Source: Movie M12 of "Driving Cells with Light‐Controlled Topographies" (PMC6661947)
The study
The authors print arrays of light-responsive azopolymer micropillars (4 µm × 4 µm cross-section, 1.3 µm high) on glass-bottom dishes. Projected polarised 532 nm laser light elongates the pillars along the polarisation direction. They test how cultured cells behave on such surfaces.

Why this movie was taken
It belongs to the experiments on MDCK (dog kidney epithelial) cells, filmed after pillars around small, early-stage colonies had been deformed. Cells were infected with lentiviruses carrying LifeAct-Ruby (red, polymerised actin) and H2B-GFP (green, nuclei). Pillars are also seen in red, by autofluorescence; deformed ones look like rows of lines. Single panel, in which the lines run in different directions in different regions. Time-lapse fluorescence microscopy; printed clock from 0.00 to 62.75 h over 252 frames, so about 15 min per frame. Scale bar 50 µm.

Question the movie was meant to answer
How do epithelial colonies grow on a deformed pillar pattern, in outline and orientation, and how do the cells within them move and divide?

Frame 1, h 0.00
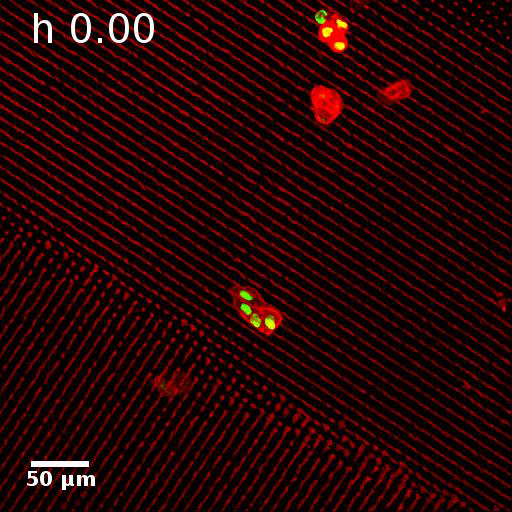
MDCK cells are kidney epithelial cells that normally divide while staying joined by cadherin junctions, so a few founders grow into a cohesive sheet. Actin drives the lamellipodia of edge cells and, with myosin, tensions the junctions and the colony rim, while integrin adhesions link it to the substrate. Ridges a few micrometres apart can bias where those adhesions form and elongate, a response called contact guidance. Here, elongated pillars form two domains of lines running nearly at right angles, separated by a band of little-deformed, dot-like pillars. The experiment asks whether this local direction steers a multicellular colony, and whether junctional cohesion averages it out.

The system is at the few-cell stage. Beside the border, four H2B-GFP nuclei share one island, its LifeAct signal concentrated at the rim and cell contacts. The island is already longer roughly along its domain's lines, though a single frame cannot separate guidance from the way the founders divided. A second four-nucleus cluster farther into this domain is compact and intensely LifeAct-positive, probably rounded and poorly spread. Neighbouring LifeAct-positive cells show little or no H2B-GFP, as expected from uneven lentiviral expression, so nuclear counts may miss cells. The perpendicular domain holds only one faint cell or small cluster, leaving most of the surface open.

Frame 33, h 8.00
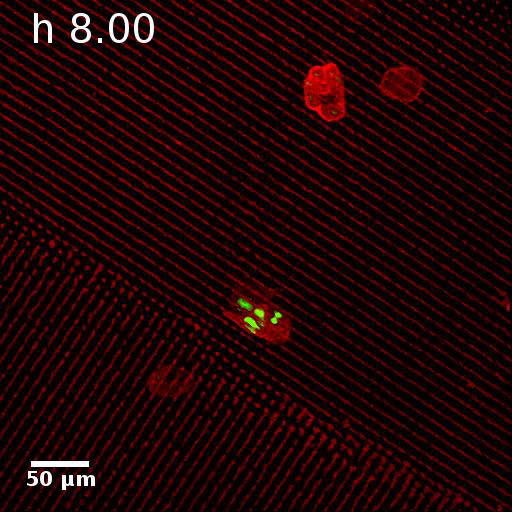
Colony growth has begun by division. In the faint group of the perpendicular domain, whose interphase nuclei are too weak in H2B-GFP to see, condensed chromatin shows up as a pair of bars at h 1.75 and further compact bodies until about h 2.75, so this group already contains dividing cells. The strongly LifeAct-positive island, also weak in interphase, shows four bright chromatin bars around its periphery at h 6.75 and more at h 7.75, and becomes lobed with more actin-outlined compartments. Its cells probably divided nearly together, as cells of recent common ancestry often do. Its long axis still crosses the lines obliquely, so alignment is not obligatory here.

The border island spreads from about 1,400 to 2,300 µm² and its LifeAct signal dims, consistent with flattening. Its nuclei shift from single file to a cluster, so its cells rearrange while cohering and the outline stays roughly along the lines. Some nuclei look streaked parallel to the ridges, probably indented by them. The outermost one differs: at h 8.00 it has become a small, bright, two-lobed body, probably in mitosis.

The compact cluster had shifted roughly 50 µm toward the field edge by h 0.25 and was gone by h 0.50, too fast for crawling, so it probably detached, supporting poor adhesion. The neighbouring single cell or small group spread into a disc without aligning.

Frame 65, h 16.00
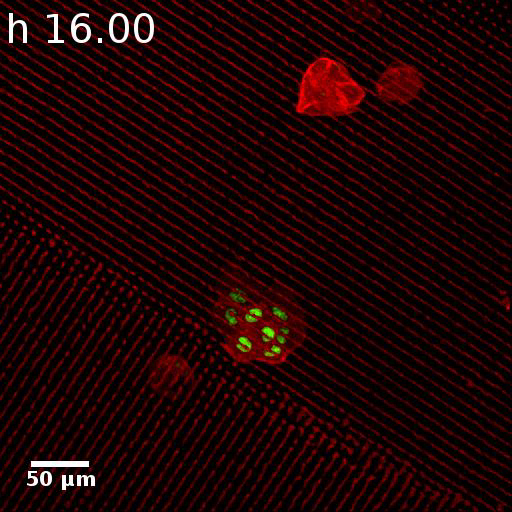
The border island has completed a loosely synchronous round of division: its four H2B-GFP nuclei become eight between about h 8.00 and h 10.00. The two-lobed body goes first, separating into two bright bars by h 8.25, and the other three follow with condensed plates at h 9.25–9.75. Growth after that is mostly spreading, as daughters flatten and rim cells advance, and the area more than doubles to about 5,000 µm² by h 16.00. The colony is still elongated roughly along the ridges at h 10.75 but nearly round by h 16.00, with a length-to-width ratio of about 1.25. Cohesion and outward spreading in all directions are probably outweighing contact guidance here. Dark bands now cross most interphase nuclei, many roughly parallel to the ridges, consistent with indentation by them.

The strongly LifeAct-positive island changes shape repeatedly, then widens into a triangle after h 14.75. Its pointed corners and straight, actin-rich edges suggest contractile bundles pulling between anchored corners, with no clear alignment to the ridges. The disc-shaped neighbour stays put, without visibly dividing or joining it. The faint group across the border shows condensed chromatin again at h 14.75–15.25, about 13 h after its last divisions.

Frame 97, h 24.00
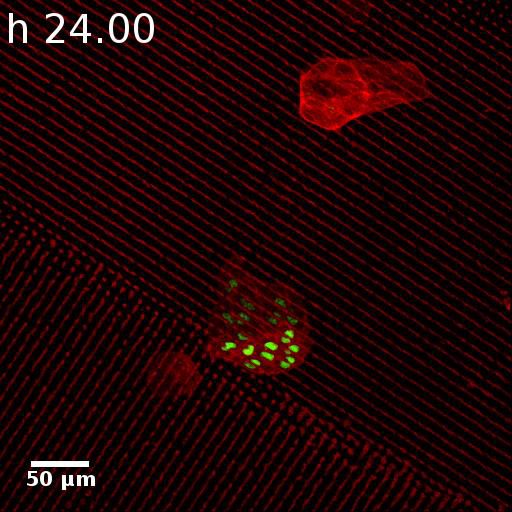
The two neighbouring LifeAct-positive groups join into one colony. The strongly labelled island's corner reaches the dimmer disc by h 18.75, their contact broadens after h 20.00, and by h 22.75 an actin-rich boundary lies between them, with a nearly continuous outer edge. Cadherin contacts probably form first, then actomyosin reinforces the shared boundary and pulls the concave rim smooth. The strong island divides as it does so: condensed bars appear in it between h 16.50 and h 20.00, roughly 10–12 h after its last round. The merged colony is elongated mainly along the line joining its two parents, oblique to the ridges, so fusion can set outline independently of contact guidance.

The border island divides again: its eight nuclei become about sixteen by h 21.25, about 10 h after the previous round. The dimmer H2B-GFP nuclei begin, with condensed bars from h 18.75, and the brighter ones follow by about an hour, so the two lineages are only loosely in step. The brighter nuclei gather on the border side, suggesting that related daughters stay together with limited mixing. The colony spreads modestly afterward, without renewed elongation along the ridges.

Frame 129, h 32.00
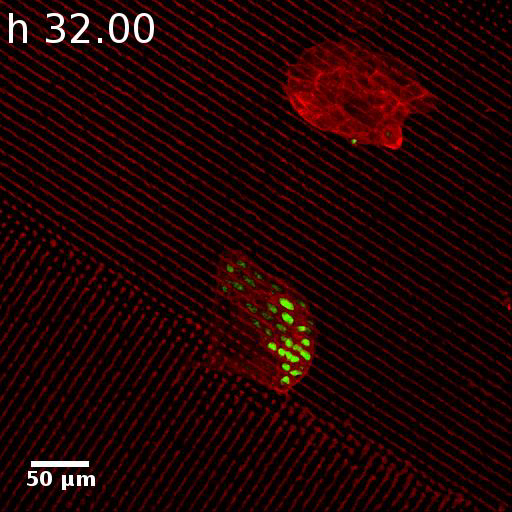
The border island captures the dim group from the perpendicular domain. That group, which shows condensed chromatin bodies again at h 25.00–26.75, stretches along its own lines toward the island while the island's near corner also reaches out. They touch by h 26.75, and by h 32.00 the group forms a faint LifeAct-positive flank with little H2B-GFP. Its approach fits contact guidance, and cohesion now bridges both domains. The island's roughly sixteen nuclei become nearly thirty, again about 10 h after the last round: the dimmer lineage divides at h 29.00–30.25, the brighter one from h 30.25 onward. The brighter nuclei shift from the border side to the opposite flank as dimmer ones move the other way round, mostly at h 29.00–31.00, suggesting collective rotation, perhaps aided by the incoming cells. The outline shows no lasting elongation along the ridges.

The other colony's two parent groups also turn around each other in the same sense, and their boundary becomes less distinct as the colony broadens, so cohesive cells can exchange places across the lines. A compact H2B-positive body emerges at its edge by h 26.75 and lies outside by h 27.75, probably an extruded dying-cell fragment. The rounded, actin-rimmed corner cell may be entering mitosis.

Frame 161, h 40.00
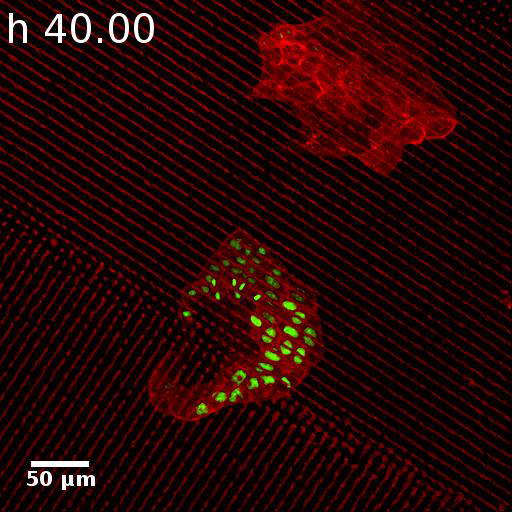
The border island changes from a turning sheet into a crescent that streams into the perpendicular domain. Its faint flank extends outward by h 33.25 and thins into an arm, and strongly H2B-positive cells file in behind it from about h 36.00. The leading cells probably pull these followers through cadherin junctions. The arm crosses the local lines obliquely, so guidance does not dictate its path. Its outward advance ends by about h 38.25, after which the end broadens while the followers keep closing on it. The bay inside the crescent is open or holds cells too dim to see.

Several small, bright chromatin bars appear in the dimmer half at h 38.25–40.25, about 10 h after that lineage's last round, and nuclei now number roughly 45. Anaphase-like pairs point in different directions, giving no sign of a consistent spindle bias in this small sample.

The other colony now reverses its turning. The debris at its rim, nearly stationary until about h 32.00, travels roughly 60 µm round the edge by h 34.75, in the opposite sense to the earlier rotation, and actin features move the same way. A compact, actin-rich body with an H2B core at its edge breaks up and sheds fragments by h 34.75, so the rounded corner cell was dying rather than dividing. The colony later spreads, lengthens roughly along its ridges and probably joins a dim group at the field edge.

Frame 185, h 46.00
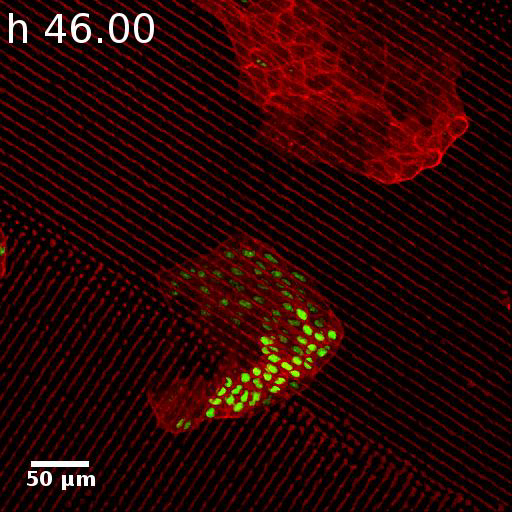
The border island's two lineages have drifted further out of phase. The dimmer half, mitotic at h 40.00, flattens as its daughters spread, and by h 46.00 its widely spaced nuclei extend into the bay and toward the border. The strongly H2B-positive half divides several hours later, beginning with the arm's leading nuclei at h 40.25–40.75. Its roughly 20 nuclei become about 40, mostly between h 43.00 and h 45.00, and remain densely packed. The arm's tip stays almost where it was before these mitoses began. The file first closes to within about 15 µm of it by h 42.00, then its leading nuclei fall back about 25 µm by h 44.00–45.00 and recover by h 46.00. Mitotic rounding or crowding may explain this retreat, but not the halted tip, which stopped first. The island's opposite corner sharpens outward meanwhile.

The other colony shows several brief, compact H2B spots at h 42.00, gone by h 43.00, probably near-synchronous mitoses in weakly expressing cells. Its scalloped front then straightens under an actin-rich edge by h 45.00, consistent with actomyosin tension closing the notch. It broadens across the ridges while extending only modestly along them.

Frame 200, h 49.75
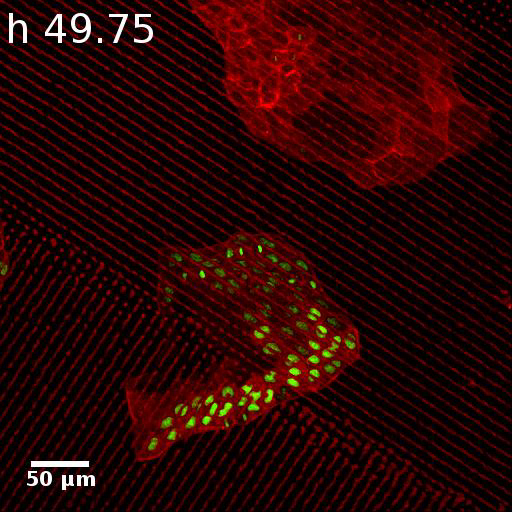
The border island's arm resumes its advance after roughly 8 h at a standstill, about 1.5 h after the dense half's mitoses subside. Strongly H2B-positive nuclei reach the arm's tip by h 47.25, and the tip gains roughly 25–30 µm, mainly until about h 48.50. Relief of crowding or pressure from the added cells may contribute, but the timing alone cannot show what released it. Its end broadens into a concave, LifeAct-rich edge between two corners, suggesting anchored contractile bundles. The opposite corner also advances, so the bright lineage spreads apart and thins at the waist, while the arm still crosses its local lines obliquely. In the dimmer half, several small, bright chromatin bodies appear from h 49.25, about 10 h after its last mitoses, as expected for the next round.

The other colony's actin-rich corner flattens and sends out a point roughly along the ridges, which broadens into a thin, dim apron by h 49.75. Behind it, rounded, actin-outlined cells and condensed H2B bars suggest new divisions. The widening dim centre may be thinly spread or weakly expressing cells, or a gap.

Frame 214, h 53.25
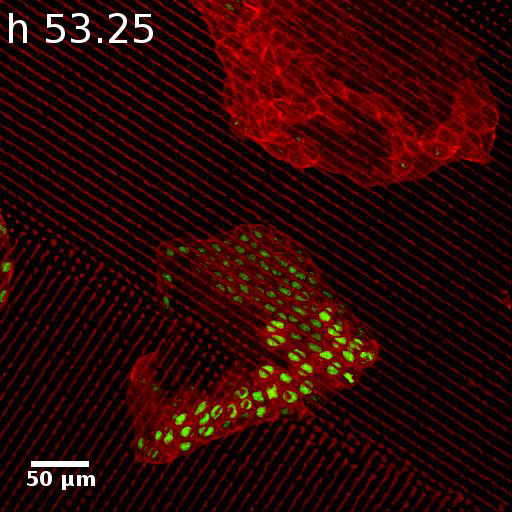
The border island's dimmer lineage finishes its expected mitotic round. Condensed chromatin bodies recur until about h 51.50, then give way to more numerous, small, evenly dim interphase nuclei. The strongly H2B-positive cells may be starting theirs, since one or two compact, irregular bodies appear at h 53.25, about 9 h after their previous peak. Their arm stops advancing at the tip, but nuclei reach its lower corner while the other corner grows into an actin-rich hook. The hook turns into the bay roughly along the local lines, consistent with contact guidance redirecting the leading cells. The island's opposite corner also advances roughly along its own ridges.

In the other colony, the thin apron fills with actin-outlined cells and broadens across the ridges, but its tip gains little. Four bright chromatin bars line its leading edge at h 51.25, so neighbouring front cells divide together, while condensed H2B in scattered rounded cells shows divisions continuing elsewhere. Actin-rich cells increasingly border the dim centre, which still could be thin cells or a gap.

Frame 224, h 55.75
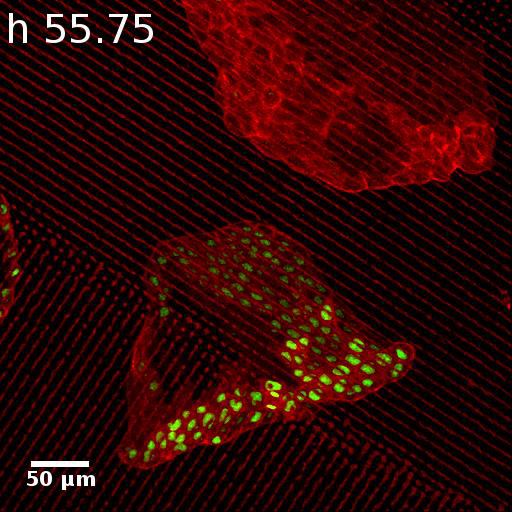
The border island closes its crescent into a ring. The arm's LifeAct-rich hook lengthens roughly along its local lines, while the dimmer half's flank reaches out across the border, and a continuous cellular strand joins them by about h 55.00. This supports guidance of the hook, although open space and attachment to its followers may also have steered it. Cadherin contacts probably secure the join. The enclosed bay shows mostly bare-looking pillars and no nuclei, so it is probably largely open.

The strongly H2B-positive cells are now in their expected mitotic round: condensed plates and paired chromatin bars appear near the opposite corner at h 53.75, then in the arm around h 55.00–55.25. Pair orientations vary. That corner nevertheless advances about 30 µm, so scattered divisions do not stop migration.

In the other colony, compact, actin-outlined cells crowd the apron's leading corner, whose edge becomes lobed without advancing, suggesting local contraction or crowding.

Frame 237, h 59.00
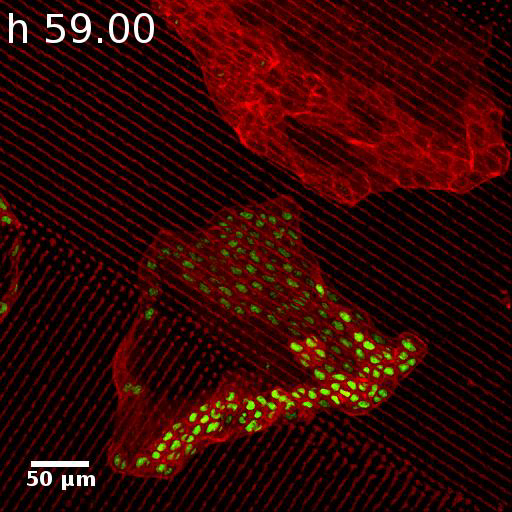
The border island's dimmer lineage opens a new front across the ridges toward the other colony. A lobe forms by h 56.75–57.50 and sharpens into a corner that gains roughly 20 µm, while the facing colony pushes out its own point after h 57.50. Their gap shrinks to roughly 15 µm without visible contact. Both crossings show that the ridges are not barriers, but whether the fronts sense each other is unknown.

The strongly H2B-positive cells still show mitotic bars at h 56.25–56.75, then pack more numerous, smaller interphase nuclei along the waist and arm, completing most of their round. The bridge stays continuous but bows outward and thins as the arm tip moves away, so the bay enlarges instead of closing. Outward traction probably exceeds any inward purse-string tension.

In the other colony, the crowded corner cells spread and their lobed edge smooths, supporting temporary crowding or contraction. Actin-rich cells converge over the dim centre, leaving a slit roughly along the ridges; it may be a gap or a very thin region.

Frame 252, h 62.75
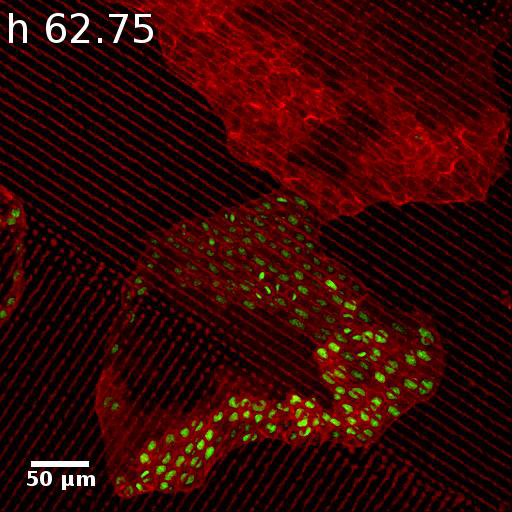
The border island and the other colony now meet, turning two approaching fronts into one bridged epithelium. Their corners touch by about h 62.00, and the contact widens to roughly 45 µm by h 62.75, crossing the ridges. H2B-GFP nuclei still stop at the interface, so the cells have not visibly mixed. Cadherin junctions are probably forming, but no distinct actin-rich boundary is visible yet.

The dimmer lineage enters its next mitotic round during this approach: condensed bars appear from h 60.50, one of them just behind the advancing corner, with others along the bridge side by h 61.50, then cluster centrally at h 62.75. This is again about 11 h after the previous round, and the bars' orientations vary. The strongly H2B-positive cells mostly remain in interphase; they spread apart in the opposite corner, which broadens into a rounded front. The bridge persists around a still-open bay, which has grown from about 3,600 µm² when it was enclosed to nearly 6,000 µm².

In the other colony, the slit widens until about h 61.75, then narrows under a faint LifeAct mesh, probably cells spreading inward.

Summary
MDCK cells build an epithelium by dividing while cadherin junctions hold them together, as actin-driven edge cells spread the sheet. Ridges bias this process but do not confine it. From four nuclei at h 0.00, the border island divided about every 10 h at first, reaching eight by h 10.00, about sixteen by h 21.25 and nearly thirty by h 32.00. It lost its early elongation by h 16.00, then probably rotated and captured a dim group from the perpendicular domain (h 24.00–32.00), while the other colony turned in the same sense and then reversed (h 32.00–34.75). After h 33, leading cells drew an arm into that domain, with strongly H2B-positive cells following. The arm's tip halted from about h 38.25 to h 46.50, starting before that lineage's main mitoses (h 43.00–45.00), during which the followers briefly fell back. The arm's hook joined the opposite flank by about h 55.00, enclosing a bay. The other colony formed by fusion (h 18.75–22.75) and expanded. The two colonies met by about h 62.00, when the island had well over 100 nuclei.

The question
The movie answers this partly. Outline follows the ridges only weakly: the island is longer along them at h 0.00, nearly round by h 16.00, and at h 46.00–62.75 spans both domains with an oblique arm. Fronts also cross the ridges to meet at h 62.00–62.75. Guidance is best supported by the hook at h 53.25–55.00 and some corners advancing along the lines. Cells move collectively, by rotation and streaming, with limited mixing between brighter and dimmer lineages (h 24.00, 46.00, 62.75). They divide in loosely synchronous rounds, with varied mitotic orientations. This movie has no flat or undeformed-pillar control within it, few colonies are visible and division axes were not measured, so the strength of guidance and any spindle bias remain unresolved.

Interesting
1. Related cells divide together, and the bright and dim lineages drift out of phase gradually: the dim one leads by about 1 h at h 19.00–21.00 and h 29.00–31.00, and by several hours after h 38.00. The dim lineage keeps a 10–11 h rhythm, while the bright one slows to about 11–13 h. Both are short for MDCK cells, which in another colony-growth experiment passed about seven cycles in 5–6 days (PMC7174381). Inherited cell-cycle timing is likely, though local crowding could contribute. The synchrony itself is fairly certain. Track lineages with a FUCCI reporter, on ridges and on flat substrate.

2. Dark bands cross many interphase nuclei, often parallel to local ridges (h 16.00, 24.00, 53.25). Nuclei on what look like undeformed pillars in a companion movie lack such bands, which ties them to the ridges. Ridges probably indent nuclei, which could alter chromatin or slow movement. I am moderately sure; ridge shadowing could mimic it. Use confocal sections with lamin labelling, and vary pillar height.

3. The bay enclosed at about h 55.00 enlarges, from about 3,600 to nearly 6,000 µm² by h 62.75, and includes little-deformed pillars. A gap on undeformed pillars in the companion movie shrinks instead, so such pillars alone do not prevent closure. Outward traction may exceed purse-string tension here. The enlargement is clear, but the cause is a guess, and very dim cells could occupy the bay. Add a membrane dye, measure traction, cut the bridge by laser, and compare holes of equal size over undeformed and deformed pillars.

